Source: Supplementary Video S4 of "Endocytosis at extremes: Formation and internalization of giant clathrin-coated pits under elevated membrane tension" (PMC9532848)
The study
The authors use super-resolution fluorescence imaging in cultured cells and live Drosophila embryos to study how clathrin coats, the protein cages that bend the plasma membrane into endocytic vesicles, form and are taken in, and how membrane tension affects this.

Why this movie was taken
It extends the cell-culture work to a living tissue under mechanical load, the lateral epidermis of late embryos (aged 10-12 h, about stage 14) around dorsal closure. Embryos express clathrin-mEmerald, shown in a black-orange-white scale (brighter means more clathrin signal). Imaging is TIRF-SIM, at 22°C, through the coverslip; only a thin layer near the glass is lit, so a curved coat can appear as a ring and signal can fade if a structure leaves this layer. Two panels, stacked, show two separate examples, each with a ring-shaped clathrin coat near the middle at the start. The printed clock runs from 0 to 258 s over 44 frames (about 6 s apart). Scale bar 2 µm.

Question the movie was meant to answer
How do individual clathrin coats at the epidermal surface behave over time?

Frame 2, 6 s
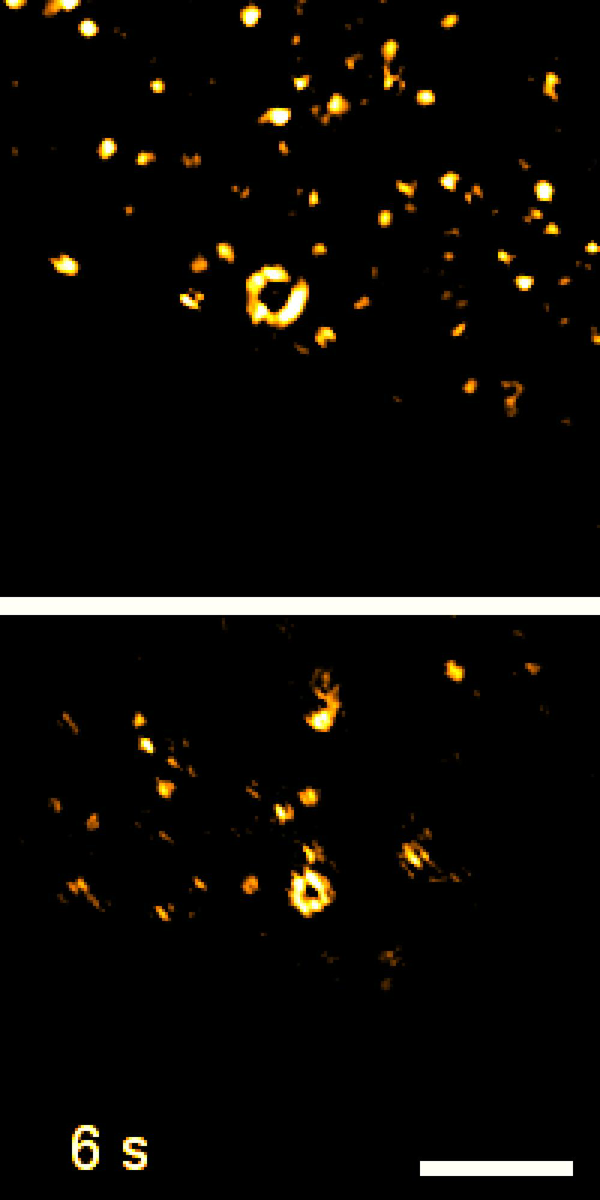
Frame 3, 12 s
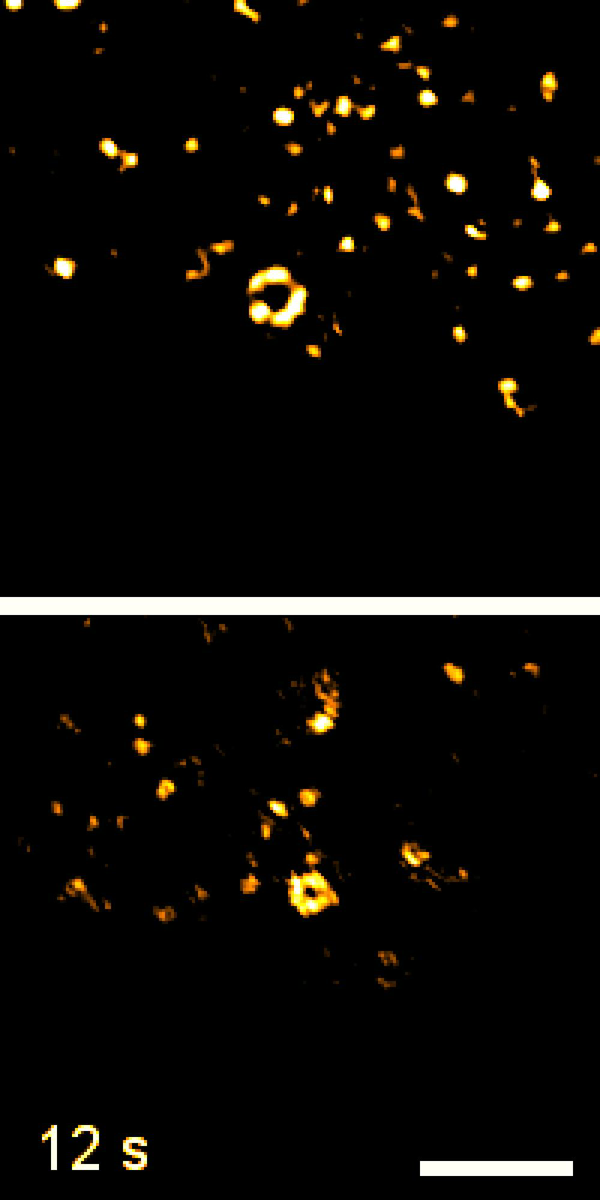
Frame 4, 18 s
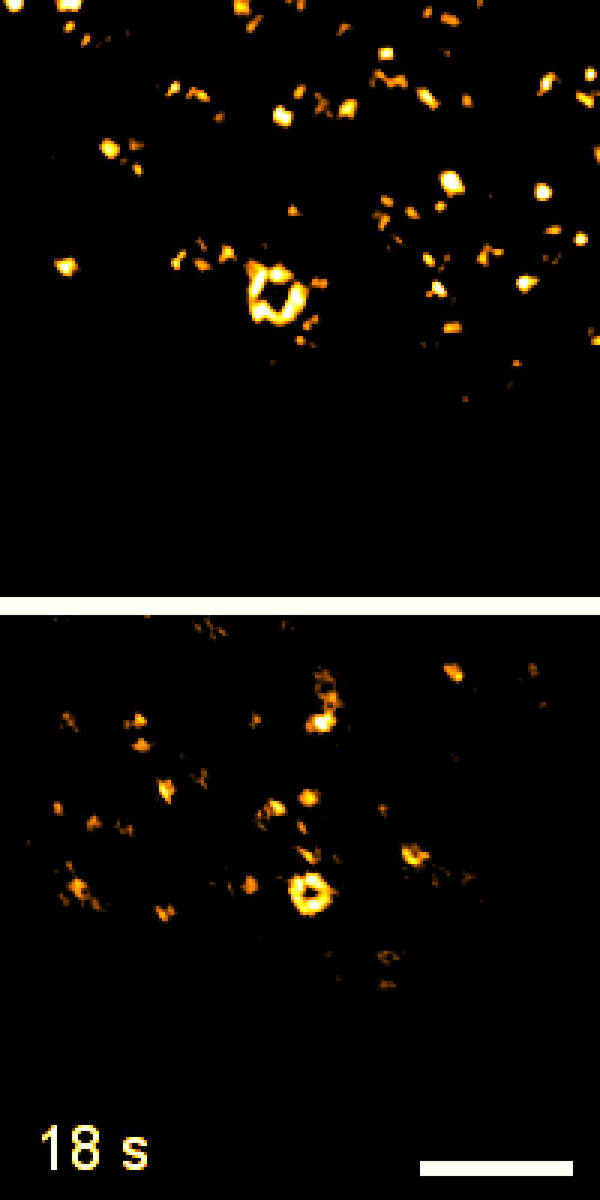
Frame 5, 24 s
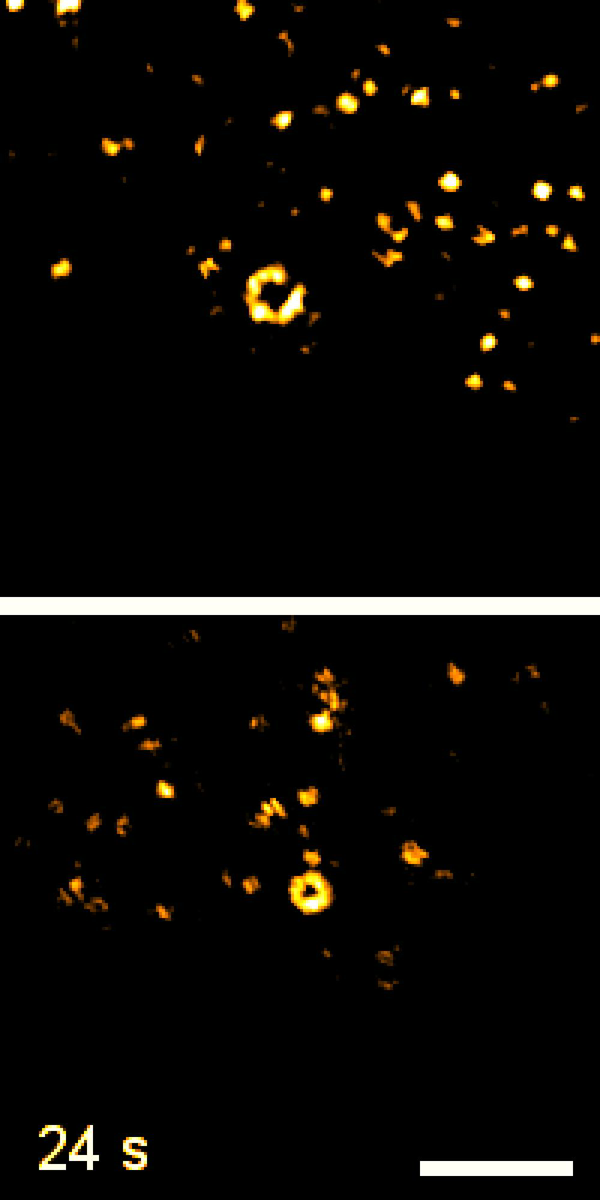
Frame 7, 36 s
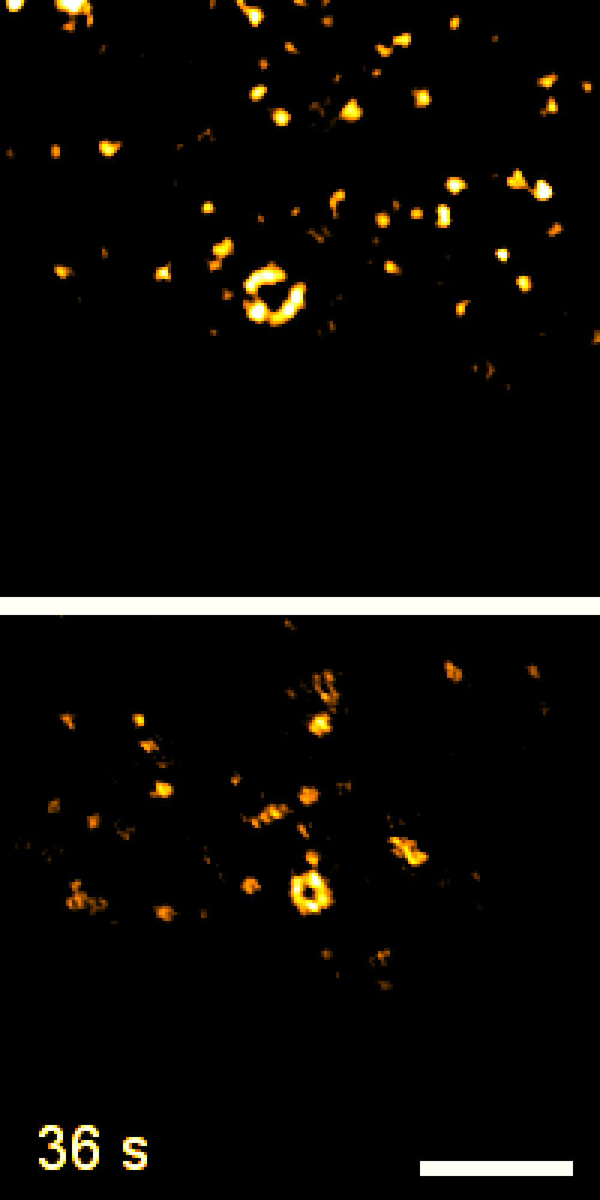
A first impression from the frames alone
Gaps return to the same two flanks, and the final opening starts beside one of them. Seen: one flank is thin or open from 6 s through most of the first minute. The other opens at 12, 36 and 54 s and refills. The opening at 96 s that widens into the split borders the first flank. Inference: the plaque may be patches joined by labile seams, or an opposite pair of sparse joints set by an axis of membrane or cortical load. Repeated opening and refilling before failure suggests local turnover, not one sudden rupture.

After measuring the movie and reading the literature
Giant clathrin ring gaps at fixed sites
In a fly embryo, one giant ring-shaped clathrin coat stays thin at the same two places for 90 seconds; one gap slowly opens and closes there before the ring opens nearby, though not at the same spot, and falls apart.

Two tests that the idea needs cannot be run here: one that separates clathrin turnover from tilt out of the lit layer, and one that compares gap angle with a tissue axis. Mechanism is therefore inference throughout.

What is seen: the giant clathrin ring in the upper panel is thin at two places, upper right (about 40 deg) and left (about 185 deg), for about 90 s. Rotating each frame at random never gives so uneven an average (p=0.0002), though every ring measured in a check also passes this weak null.

The two places differ. The upper-right gap deepens over 24 s, stays almost dark until 54 s and fills by 72-78 s, a slow course above frame noise (autocorrelation 0.59, p=0.003). The left gap dips at 12, 36, 54 and 90 s as reported, but successive frames are unrelated (p=0.54). A permanently thin spot crossing the display threshold explains much of that, so repeated molecular refilling on the left is not shown.

At 96 s the ring opens at 60-85 deg, beside the upper-right site. That site was largely filled just before, and the weakest place, on the left, was full in the next frame. A 25-30 deg turn would bring the old gap to the new one, but frames 16 and 17 align poorly, and landing this close to either site has about a 39% chance. This coat does not show that gaps mark the break.

Across movies, a reversible deep gap occurs in 3 of 5 coats measured, and the final opening falls on an earlier gap angle in 2 of 4: a cultured-cell coat and GCP1 of Video 3 (275 then 270 deg). GCP1 is noisy and its weakest place moved between the two gaps; the cultured-cell dips may be the start of its opening. Three further coats were not measured.

SIM pattern artefact is unlikely for the upper-right gap: noise vectors lie near 5, 65 and 125 deg and the static profile has almost no sixfold part. The left site is near one vector and threefold distortion is visible, so some contribution remains.

The paper reports splitting and models and draws strained breaks, but its radial averages remove angle. Seams and live division at actin-rich clefts are known in flat plaques (PMC9576739). What is left as new is only that a gap can close and return at one angle. Patches with weak joints are plausible and ordinary; a load axis is unsupported. FRAP, a membrane marker and GI-SIM depth would decide.

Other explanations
1. W-flank opening and refilling is display threshold and SIM noise on a permanently thin spot (55% for W alone): for, no memory between frames, and triangular rim distortions come and go in both panels; W at 185 deg lies near one SIM vector (about 5 deg modulo 180). Against, its SD is high for this ring (.21 v .13).
2. Both flanks are a SIM pattern artefact (10%): noise in Video 3 gives vectors at about 5, 65 and 125 deg. Sixfold static part is about 0 and the NE site is off these directions. Harmonic 3 is strong in both rings of this movie (.38, .66), so a contribution is not excluded, and Video 3's directions may not hold for this cropped movie. No simulated SIM reconstruction was run.
3. One side tilts or lifts out of the TIRF layer (25-30%): would give a slow reversible dimming like NE; untested.
4. Neighbouring pits pass over the rim and fill the gap (15%): many move nearby; not separable in one colour.
5. Bleaching or drift: not sufficient; profiles are normalised per frame and centre SD is 0.9-1.5 px. The median falls from .93 to .64 by frame 14, so relative refilling is partly helped by a dimmer rim, but far from fully.

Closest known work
PMC9532848 (source, opened): same coats splitting, breaks drawn at strained joints between domes; no gap dynamics before the split. PMC9576739 (opened at passages; nearest independent paper): seams divide flat clathrin lattices into pit-sized subdomains, branched actin enters seams and bays, and live TIRF shows division at cortactin-positive clefts. Same: patches with weak joints that part there. Different: flat plaques, mammalian cells, seams by static EM. Left as new: a gap in a giant coat that closes again and recurs at one angle; not found in the passages read. PMC2731173 (opened at passages): suggests clathrin exchange in plaques through auxilin/Hsc70; no rim gaps. PMC5511353 (opened; only a reference-list passage matched): plaques as endocytic hubs. PMC13522860 (review, opened at passages): cites giant pits; no seam passages matched. PMC8363152 (not opened, abstract opening only): strained lattices relax after nanodissection.

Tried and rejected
Coupling of the two flanks: Spearman .14 and -.21 by the two measures, not significant. Opposite pair: about 145 deg, not 180. Break at the old site: not so in this coat; landing within 35 deg of either of two sites has about 39% chance. Load axis: cannot be tested. Whole-field focus or duplicated frames: rejected. Tracking limits: the first tracker lost the lower ring at frame 25, replaced by a fixed centre; the Video 1 hull centre misplaces frame 26, whose angles are not used, and its gap state was judged by eye; GCP1 is noisy and its centre was refitted per window.

